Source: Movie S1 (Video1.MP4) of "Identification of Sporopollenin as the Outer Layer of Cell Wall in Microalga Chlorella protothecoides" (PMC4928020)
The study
The authors examine the structure and composition of the cell wall of this unicellular green alga, a candidate for biodiesel production, using electron microscopy, enzyme and chemical treatments, infrared spectroscopy, gene analysis and oil extraction tests.

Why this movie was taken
To follow living single cells of C. protothecoides (sp. 0710) over time while they are retained in the chambers of a microfluidic device. Images are bright field, from a Nikon TE2000 time-lapse microscope; there is no stain or fluorescent marker. It is a single field of view without panels. The frame interval is given as 20 min in the methods but 15 min in a figure legend. No clock or scale bar is visible in the frames shown. Both autotrophic and heterotrophic cultures were studied; which one is shown here is not stated.

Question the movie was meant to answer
How do individual cells of this alga grow and reproduce, and what can be seen of their walls as they do so?

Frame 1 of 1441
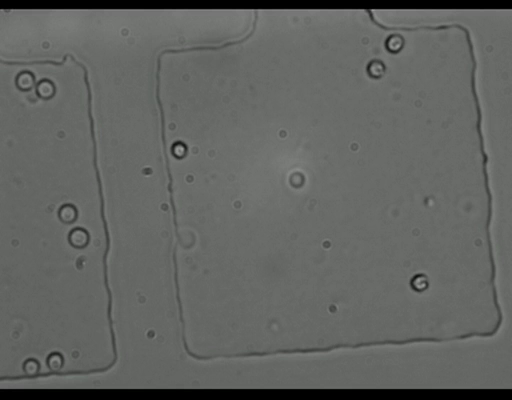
Chlorella protothecoides lives as a single, non-motile cell enclosed in a wall that resists turgor and must still give way for growth and reproduction. Chlorella species are known to multiply by autosporulation: a cell enlarges, its nucleus and cytoplasm divide inside the intact wall, each daughter builds its own wall, and the mother wall then ruptures to release them, leaving an empty shell. Keeping the same cells in microfluidic chambers while medium reaches them should show how far each one grows, how many daughters it forms, and what becomes of the old wall.

The population is now sparse, with about ten clearly focused cells in two chambers, all spherical, as expected of turgid walled cells. None shows clear partitions between daughters, so most are probably in the growth phase, although early nuclear division would be invisible without a stain. Their modest differences in size probably reflect different stages of the cycle. Several cells sit in pairs, which could be recently released sisters or chance neighbours from loading. One isolated cell has curved internal structure, possibly chloroplast, storage material or early cleavage. The dark rims mark cell boundaries but largely reflect refraction, so they cannot give wall thickness. No object is identifiable as a shed wall yet.

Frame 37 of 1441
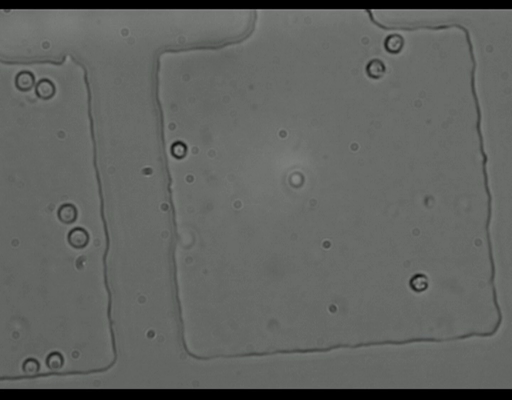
The cells hold steady over this interval: none divides, releases daughters or sheds a wall, and no diameter changes measurably. That is expected, because each picture is held for about 15 movie frames, so only two or three exposures, at most about an hour, have passed. It does not mean the cells are inactive: a sphere that doubles its volume widens by only about a quarter, so growth over so short a time would go undetected, and cells newly loaded into the device may also be in a lag phase.

Each cell stays where it was, including both members of every pair, as expected for walled cells without flagella in still fluid. Their contents shift slightly in contrast, most noticeably in the pair near the large chamber's upper corner. This could be organelles or storage granules moving, but a small focus change would look much the same. The isolated cell's curved internal structure persists without becoming a partition, which modestly favours chloroplast or storage material over cleavage.

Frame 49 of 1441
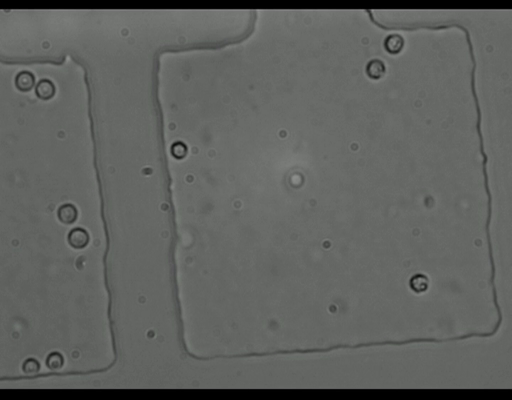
The cells remain in the same state: all are still intact, round and in place, with no measurable gain in diameter and no division, release of daughters or empty wall. Growth is therefore either slow, below what diameter can reveal, or not yet resumed after loading, and these frames cannot separate those possibilities.

The isolated cell in the large chamber shows the clearest internal difference, as its curved structure now looks more compact and lies toward one side. An organelle or storage body could have shifted inside the wall, but the chamber edges also changed contrast, so a slight focus drift may account for it. No partition crosses the cell, so cleavage still has no support. The neighbours within each pair keep their spacing, which fits walled cells that neither swim nor visibly expand against one another.

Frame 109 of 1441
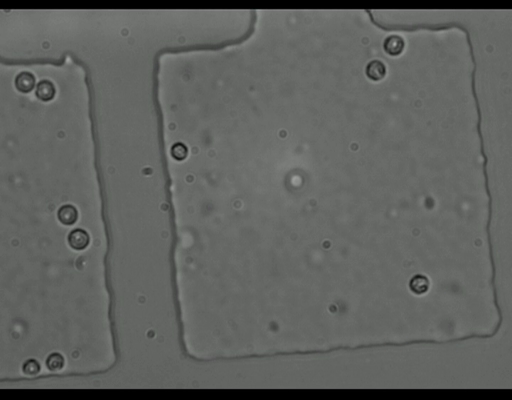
The algae show no visible progress toward reproduction: all ten cells keep their round outlines and their partners, with no division, daughter release, shed wall or measurable widening. Any growth so far has been too small to separate from the focus change, and a nucleus could already be dividing unseen in these unstained cells. The walls show no visible deformation or rupture.

The cell interiors do look more textured, especially in the smaller chamber's pairs and in the small cell beside the large chamber's side wall, whose clear centre has become mottled. Chloroplast lobes, starch or oil bodies could be rearranging or accumulating, but the chamber edges thickened at the same time, so focus drift probably explains much of it.

The isolated cell's curved structure again spans more of the interior, so the compaction I noted earlier was not a lasting shift. It still forms no complete partition, leaving cleavage unsupported.

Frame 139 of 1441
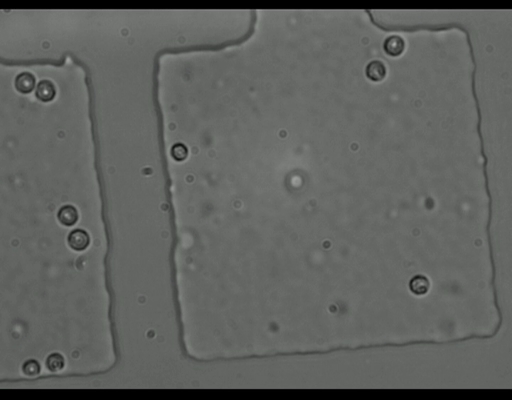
The algae show no visible progress through the cycle over this interval. All ten cells stay intact, round and beside the same neighbours, with no daughter partition or empty wall. Any widening is about one percent, close to the limit of what can be detected, and no mother wall has begun to open.

Inside the isolated cell, the curved structure has changed contrast again without extending into a partition, and the small cell by the large chamber's side wall keeps its mottled interior. Organelles or storage bodies may be moving slightly, but these differences are no larger than the fluctuations seen before, so they do not show oil accumulating or cleavage starting. Visible cleavage and daughter release have not begun, although early nuclear division inside an unchanged wall would still be hidden.

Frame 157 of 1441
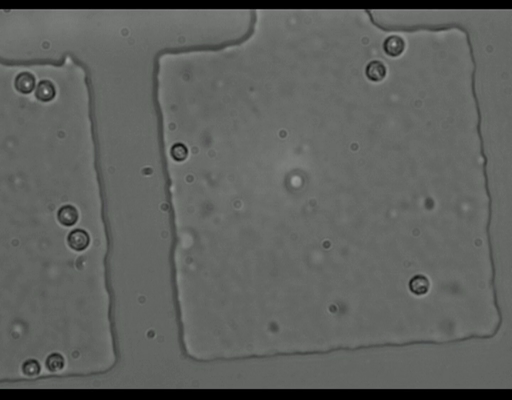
The algae again make no visible progress toward reproduction: all ten cells remain intact and round beside the same neighbours, and none widens measurably, cleaves or opens its wall. The small bright and dark spots inside them vary only slightly, no more than before, so they give no evidence of storage products building up or of division beginning. The isolated cell's curved structure also stays short of a partition.

Both members of each pair have kept separate, complete outlines throughout. If they are sisters, they had therefore already parted before the movie began, and no pair is still emerging from a shared mother wall.

A faint crescent beside the middle pair in the small chamber has also stayed unchanged. It could be a piece of old mother wall, which would be thin and nearly empty, but its release was not seen and debris would look similar, so it is not evidence of hatching.

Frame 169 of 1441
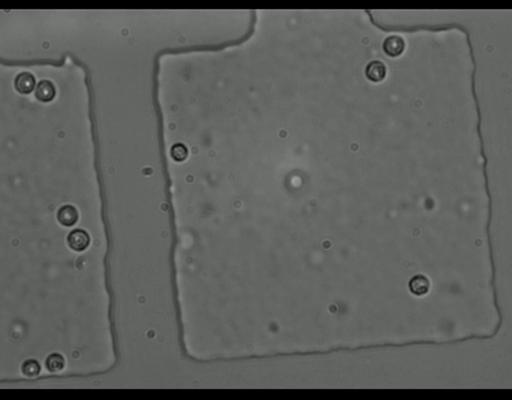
The algae still show no visible reproduction. All ten cells remain round and intact beside the same neighbours, with no cleavage or wall opening. The central bright points in the small chamber's upper pair look slightly stronger. A refractile body such as a starch or oil deposit could be moving there, but a spherical cell also focuses light like a lens, and the change is within earlier fluctuations.

The step from one view to the next is too small to see, but it adds up: since frame 109, at nearly the same focus, most cells have become about 4% wider, roughly 10–15% more in volume. They are therefore growing slowly, and their walls are extending without opening. The small cell by the large chamber's side wall is the exception, with hardly any gain so far. The quiet period is also short. Each exposure is held for about 15 movie frames, so only about eleven have been taken, or roughly three to four hours at 15 or 20 minutes each. Growth this slow over so little time explains why nothing obvious has happened, without needing a long lag or poor supply.

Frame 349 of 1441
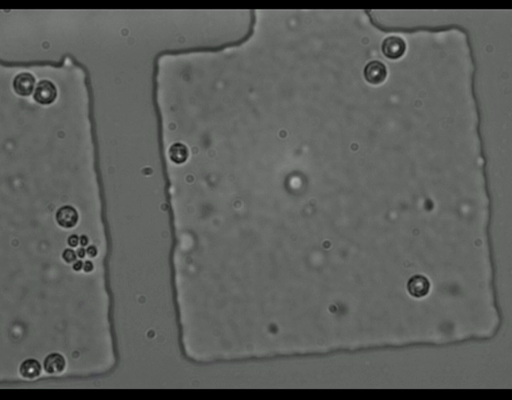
The alga has now reproduced: the lower cell of the middle pair has opened and released a cluster of at least seven small daughters, fitting autosporulation. The mother was still round and whole about a third of the way through the interval and the daughters were already separate at the next exposure, so release took no more than 15–20 minutes, quick compared with the long preparation. Each daughter is roughly half the mother's width, about an eighth of her volume, so three rounds of division giving eight is likely, with one daughter hidden or lost. They shift slightly but stay together, perhaps held by wall remnants; no empty mother wall can be distinguished.

The other cells have kept growing and are about a tenth wider, roughly a quarter to a third more in volume. The small one by the large chamber's side wall has now joined in, though it gains slightly less. Slow growth and hidden division therefore filled the quiet period before this release. The mother's surviving neighbour has developed lobed, mottled contents that persist, possibly early cleavage, though chloroplast lobes or storage bodies could look similar.

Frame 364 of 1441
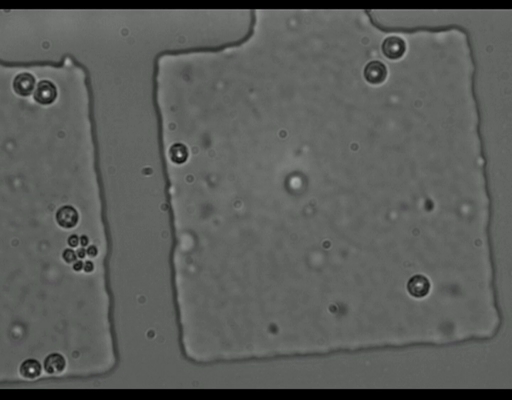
The new daughters are in a quiet period after release: all seven visible cells keep their places and spacing, and none enlarges measurably. Cells this small would be expected to jostle by Brownian motion if they were free, so something probably holds them, such as remnants of the mother wall, sticky matrix or contact with the chamber floor; no wall fragment is visible to decide between these.

The daughters are not identical. Several are oval or angular, perhaps retaining the shapes they had when packed inside the mother, with turgor and wall growth yet to round them up. The one at the cluster's outer side is clearly larger and polygonal. It could be two overlapping daughters or a cell that missed the last division, so my count of eight, with one "hidden or lost", was only one possibility.

The mother's former neighbour stays round and unopened with its mottled contents, so cleavage there remains unproven. No other cell releases daughters.

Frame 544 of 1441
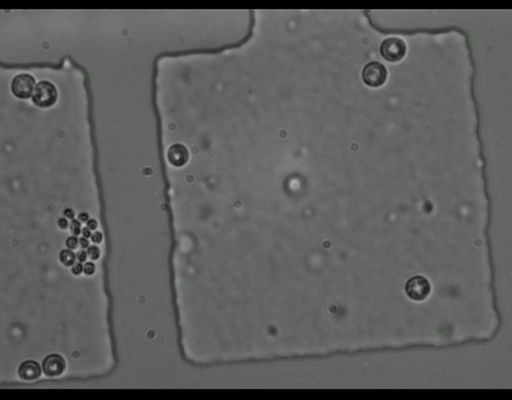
The second cell of the middle pair has now completed autosporulation, releasing a clutch beside its sister or neighbour's daughters. Before release the cell widened while its mottled contents sharpened into several rounded compartments inside one intact outline; their persistence and the outcome now favour cleavage over storage bodies. It stayed whole until late in the interval, so the wall gave way quickly after slow internal division, probably through enzymatic weakening plus pressure from the packed daughters. Seven small bodies are distinct, and one elongated body could be two, so eight is again likely. They spread beyond the mother's outline but stay clustered, with no empty wall discernible.

Some of the first clutch have enlarged and rounded slightly, consistent with turgor and wall growth. Its largest member now has a single round outline, making my overlapping-daughters reading less likely. The unreleased cells have also widened, those in the upper pairs by roughly a tenth, so growth continues while walls expand without opening.

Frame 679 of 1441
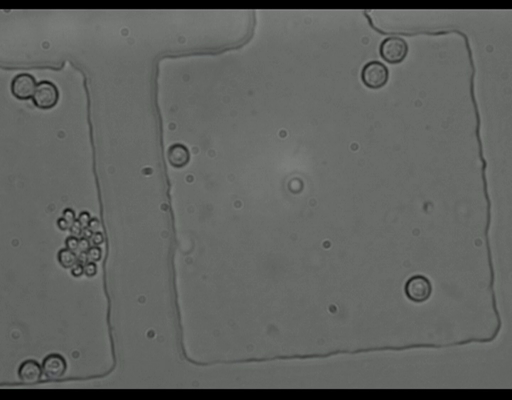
The remaining mother-sized cells are still growing before reproduction, and their walls expand without opening. Compared at similar focus, both upper pairs, the isolated cell and the small cell by the large chamber's side wall each widen by roughly 8–10%, which for a whole sphere means about a quarter to a third more volume. Growth is therefore continuing at about the earlier pace.

Several of these cells, including the isolated one, replace a single bright centre with mottled or lobed contents that persist through the later part of the interval. The second mother of the middle pair looked similar before it released daughters, so early cleavage is possible, although chloroplast lobes or storage bodies still fit and no complete partitions are visible. The smoother interiors at the end come from a focus shift, so they do not show that these structures were lost.

Both released clutches stay clustered, with no further division, so adhesion or wall remnants probably still hold them. No empty mother wall can be distinguished.

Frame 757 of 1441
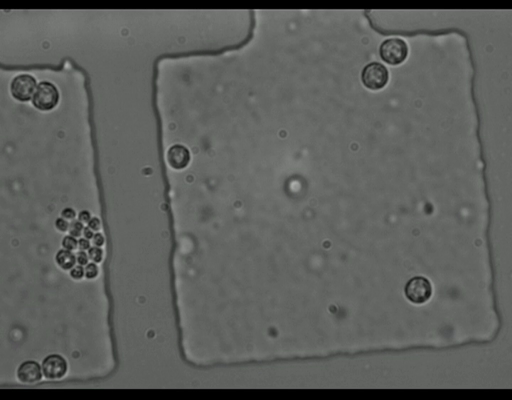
The algae are between reproductive events: all eight mother-sized cells stay round and closed, and both clutches remain together. Growth goes on quietly: at comparable focus the mother-sized cells gain only about 3% in width, roughly a tenth in volume, while their walls hold and any internal division continues out of sight.

Lobed contents reappear in the unreleased cells, which supports my earlier view that these structures had not been lost. However, they return abruptly, together with darker chamber edges, so the focus changed and the cells need not have advanced. Similar dark patches and bright spots now show inside the young daughters, which are unlikely to be cleaving so soon. Mottling alone is therefore a weaker sign of cleavage than I suggested; chloroplast lobes and refractile storage bodies fit as well.

About fourteen daughters stand out with separate outlines. The large one in the first clutch is about 1.4 times as wide as its sisters, so at least twice their volume. It probably skipped the last division, which would explain seven cells without one being hidden or lost.

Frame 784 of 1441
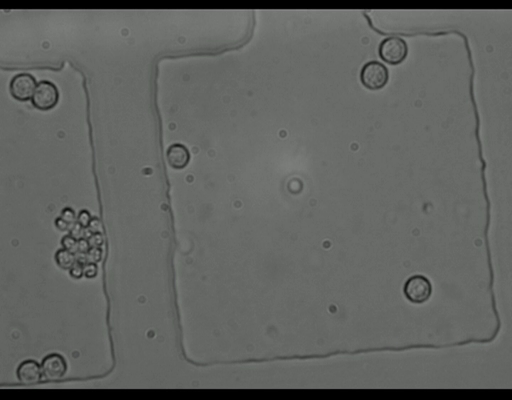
The algae remain between reproductive events: all eight mother-sized cells stay round and closed beside the same neighbours, and both clutches keep their arrangement without further division or dispersal. The apparent slight widening of some larger cells accompanies a focus change, so it is not evidence of growth.

That change does help with the contents. The lobes and dark patches fade to fine granularity in mother-sized cells and to nearly clear interiors in the daughters, so much of the mottling probably came from refractile chloroplast or storage material viewed out of focus. At this focus the boundaries between touching daughters are still visible, but no comparable partitions cross the unreleased cells. They probably do not yet hold a full set of walled daughters, although tightly packed daughters would have weaker contrast, and early nuclear division would remain hidden.

No empty mother wall appears around either clutch at this focus, so what holds the daughters together is still unresolved.

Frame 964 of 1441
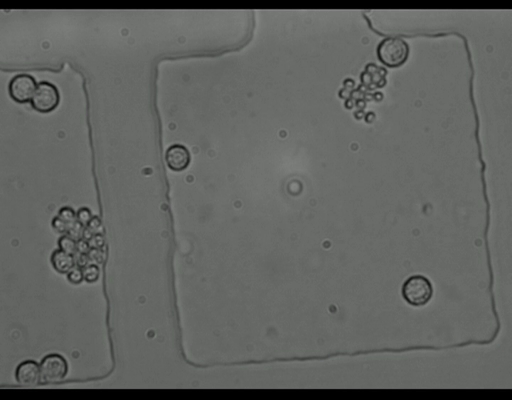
A third mother has completed autosporulation: the lower cell of the large chamber's upper pair was still round and closed late in the interval, then became a loose clutch beside its intact neighbour. About fifteen daughters are distinguishable, each roughly a third to two-fifths of the mother's width. Sixteen is therefore likely, meaning four rounds of division instead of the three inferred for the middle pair. Daughter number probably varies with how much a mother grows before dividing. The clutch spreads well beyond the mother's outline, and no shed wall can be made out.

Just before release, this mother showed only fine granularity, so my earlier inference that the absence of visible partitions meant no full set of daughters was unsafe.

Growth continues elsewhere. At comparable focus, the surviving neighbour and the isolated cell are about a tenth wider, roughly a third more volume, while their walls stay closed. Many daughters in the older clutches have also enlarged and rounded, consistent with turgor-driven expansion of new walls.

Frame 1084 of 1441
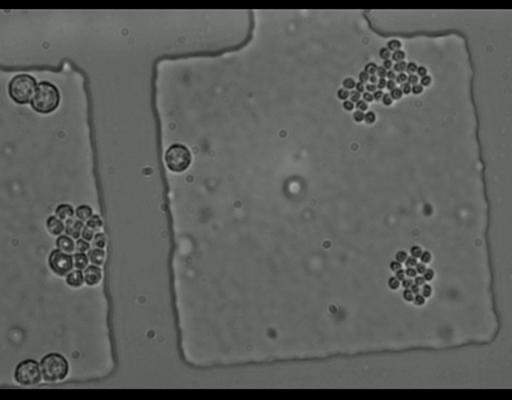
Two more mothers have completed autosporulation almost together: the surviving neighbour of the large chamber's upper pair and the isolated cell. Both stayed round and closed early in the interval, then opened within the same short window. They may simply have reached the same stage together, or shared a trigger such as a change in medium; these frames cannot tell.

The isolated cell yields about sixteen daughters, each slightly over a third of its width, which supports four rounds of division. The neighbour probably made a similar number, as some thirty cells now lie in the merged clutch. Again no complete partitions showed before release and no empty wall can be distinguished afterward.

The older clutch's outer daughters barely moved when their neighbour opened beside them, so they are probably stuck to the chamber or confined by its depth, making enclosure in a wall remnant less necessary. The five remaining mother-sized cells stay closed, while the middle clutch's daughters enlarge modestly, most clearly its largest cell.

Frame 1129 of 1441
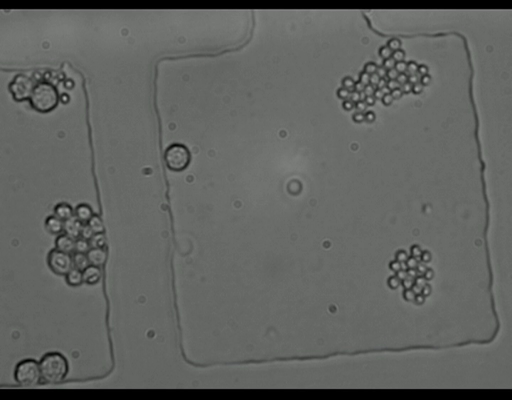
A sixth mother has completed autosporulation: the outer cell of the small chamber's upper pair opened early in the interval, and its daughters have barely moved since. Unlike the earlier loose clutches, this brood is split. A compact, lobed mass remains at the mother's site, while six or seven small daughters lie along the intact neighbour's far side, some more than a mother's width away. The wall probably gave way on one side, so pressure from the packed daughters or local flow carried some out while adhesion or a wall remnant held the rest. No wall fragment is distinguishable. The separate daughters are about a third of the mother's width, which fits roughly sixteen, but the mass cannot be counted.

That the scattered daughters then stay put again suggests sticking or confinement. Four mother-sized cells remain closed, including the neighbour. The older daughters' smoother interiors and fuller outlines come with a focus change, so they do not show growth.

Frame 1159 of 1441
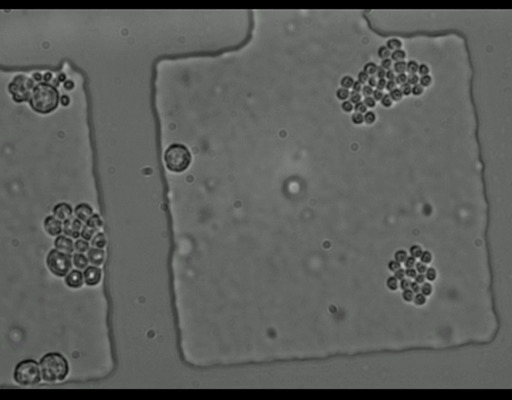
The algae are between releases: the four remaining mother-sized cells stay round and closed, and every brood keeps its arrangement. The apparent sharpening of their contents comes with an abrupt focus change and then holds steady, so it does not show cleavage starting.

This focus does resolve the young daughters better. The isolated cell's brood now separates into about sixteen bodies, strengthening the case for four rounds of division. Many of these daughters are oval, as are several scattered beside the small chamber's upper mother, so their rounder look in the last view was partly optical and they may not yet have rounded up. The compact mass beside that mother keeps a scalloped outline, as if daughters bulge at its edge; adhesion or a thin, conforming wall remnant could hold it.

In the middle clutch, older daughters meet along flattened sides, probably from growing while crowded. One near its upper centre appears subdivided, but overlap or storage bodies could explain that as well as early cleavage.

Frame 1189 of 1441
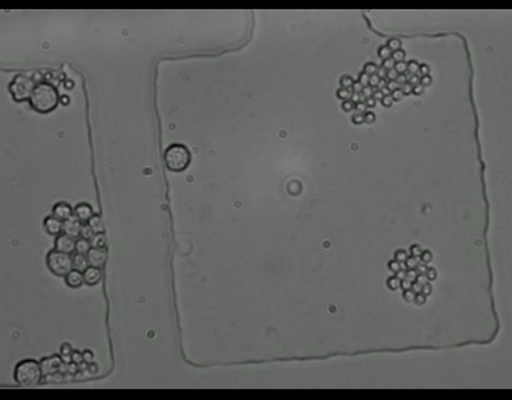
A seventh mother has completed autosporulation: the inner cell of the small chamber's lower pair was still round and closed early in the interval, then opened abruptly, and its daughters have barely moved since. Seven or eight small bodies lie on the side away from its neighbour, reaching about one mother-width beyond her former edge, while a crowded group remains at the mother's site. They are a little over a third of her width, so sixteen is plausible, but overlap prevents a count. This one-sided spread resembles the upper pair's split brood, toward the same side wall, so local flow may have contributed as well as the position of the rupture. No empty wall can be distinguished.

The neighbour stays closed, as partners did after each earlier release from a pair, so one cell's opening does not immediately trigger the next. Three mother-sized cells remain. In the middle clutch, the subdivided daughter's pattern weakens with a focus change, leaving cleavage unproven; the older cells' fuller outlines likewise do not show growth.

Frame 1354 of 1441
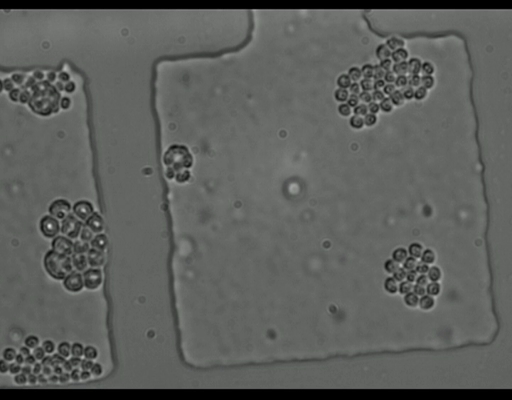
All ten original mothers have now reached the end of their cycle: the cell by the large chamber's side wall and the lower pair's outer cell have opened, and the upper pair's inner cell has probably done so. My earlier picture of release as quick needs correcting, because opening and dispersal can be separate steps. The side-wall cell first showed one small bulge, the size of a daughter, which stayed for about seven exposures, or roughly two hours; then a second, larger daughter emerged beside it while the others stayed packed in a scalloped rosette. A local wall breach, with a thin remnant or adhesion retaining the rest, would explain this, though no wall is distinguishable.

The lower cell likewise became lobed, with a single daughter beside it, and held for several exposures before its brood spread out all at once. The upper pair's older compact mass has also separated, so whatever held it was temporary; its former neighbour is now a similar rosette.

Daughters in the older clutches are growing: at comparable focus each brood's footprint expands by roughly a tenth. The middle clutch's largest cell remains closed, its mottling still not proof of cleavage.

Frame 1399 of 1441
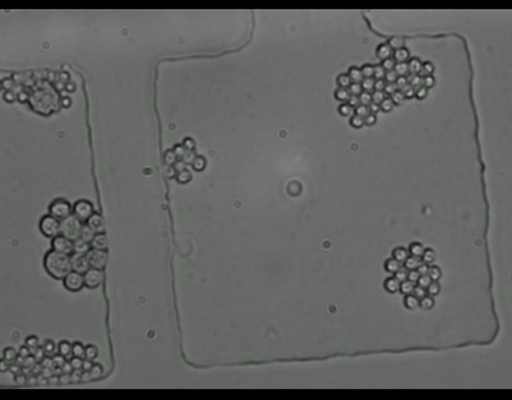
The side-wall cell has finished its two-step release: the rosette stayed packed for most of the interval, then came apart between one exposure and the next. The two daughters already outside kept their places while their sisters spread up and away from the chamber wall. Such a sudden, collective release fits a retaining wall remnant giving way better than gradual loss of stickiness, although no remnant or empty shell can be distinguished.

Eight daughters are now countable, not all equal, each roughly half the mother's width and so near an eighth of her volume, which supports three rounds of division. At release she was about a tenth narrower than the mothers that made about sixteen, which fits the idea that size reached before division sets daughter number. Starting size alone does not explain it, since the first middle mother began among the largest cells and also made about eight.

The small chamber's upper rosette remains compact and scalloped, so its daughters are probably formed but still held. The older daughters look rounder and clearer mainly because focus changed, and none releases a second generation; the middle clutch's largest cell also stays closed.

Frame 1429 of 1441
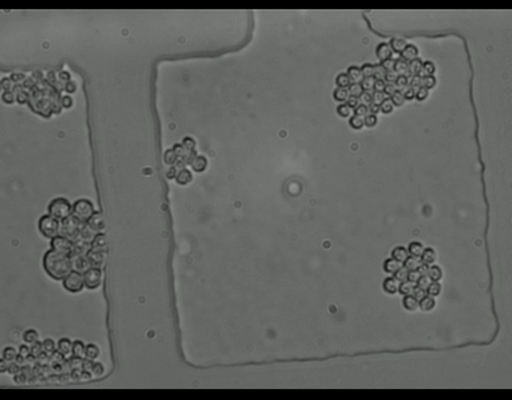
The algae are between releases, and no further wall opens. The last rosette, beside the small chamber's upper wall, stays packed, but a focus change now resolves rounded bodies within it as well as the scallops at its edge. This strengthens the case that its daughters are already formed and still held, by a thin wall remnant or by adhesion; no remnant can be distinguished.

The broods mostly keep their places, including the side-wall cell's newly spread daughters, several of which remain oval. Two edges rearrange slightly: the upper daughters of the large chamber's merged clutch shift sideways, and a daughter on top of the small chamber's lower brood moves outward. Growing neighbours may be pushing them, though local flow could do the same. The daughters are therefore restrained but not fixed rigidly in place.

The middle clutch's largest cell stays closed, and none of the older daughters releases a second generation. Their sharper internal spots arrive with the focus change, so they do not show storage build-up or cleavage.

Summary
*Chlorella protothecoides* enlarges inside a wall that expands without opening, divides internally, then breaches the wall to release many daughters: autosporulation. Each exposure is held for about 15 movie frames, so the film spans about 96 intervals: roughly 24 hours at 15 minutes or 32 hours at 20.

Ten round cells grew slowly and fairly steadily. Widening was already measurable between frames 109 and 169 (about 4%), except in the small side-wall cell. By frame 679 the cells that could be compared at similar focus were roughly 25–45% wider, two to three times their starting volume. The middle pair released first (at about 244 and 529), each giving probably seven or eight daughters. The large chamber's upper pair (about 949 and 1024) and the isolated cell (also 1024) followed; the isolated cell gave about sixteen. The small chamber's upper and lower cells began opening at about 1099 and 1174, and the side-wall cell by 1204. All ten mothers had opened, or had become packed rosettes, by 1354. The side-wall cell's rosette dispersed by 1399; one other was still packed at 1429.

Daughters then grew in place: the isolated cell's brood covered about half as much area again by 1399 as at 1054, but no daughter released a second generation. Growth is gradual. The first five releases were each complete within one exposure interval; the later ones mostly came in stages or left part of the brood packed.

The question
The movie answers the question partly. It shows clearly that single cells grow as closed spheres and reproduce by multiple fission, with no budding or simple splitting in two. Frames 1, 157 and 679 show the growth; 349, 544, 964, 1084 and 1129 show broods replacing intact mothers; 1429 shows daughters enlarging.

It says little directly about walls. They must extend during growth, then fail locally or suddenly, and rosettes at 1354–1429 suggest retaining remnants. However, no shed wall was identified, dark rims are largely refraction, and internal partitions were never certain, so wall thickness, layering, daughter-wall formation and the opening mechanism remain unseen. The culture condition is also unknown.

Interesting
1. Brood size may follow mother size at release. Both middle mothers and the side-wall cell, about a tenth to a quarter narrower at release, gave about eight daughters; larger mothers gave about sixteen. Starting size does not predict this. In the related alga *Parachlorella kessleri*, rounds of division rise with growth conditions, giving 2 to 16 daughters (PMC8232753), and up to 16 small cells have been seen inside one *A. protothecoides* cell (PMC11052296). Moderately confident, since overlap limits counts. Test: measure volume at release in many cells, with nuclear staining and controlled nutrients.

2. Opening and dispersal can be separate. The side-wall cell let out two daughters, held the others as a rosette, then dispersed abruptly about 13 exposures, three to four hours, after its first bulge. Three small-chamber mothers also kept broods packed, one for about 17 exposures. A wall remnant may be retaining them, or adhesion, and crowding by neighbours or chamber walls could contribute. The delay is clear; its cause is uncertain. Test: label mother walls before release, then add wall-degrading enzymes or change flow.

3. One daughter in the first clutch was at least twice its sisters' volume and by 1429 was about mother-sized, yet still closed. It may have skipped a division, and size alone may not trigger release. The size difference is certain; the explanation is tentative. Test: track nuclei and DNA content, and follow its next brood.

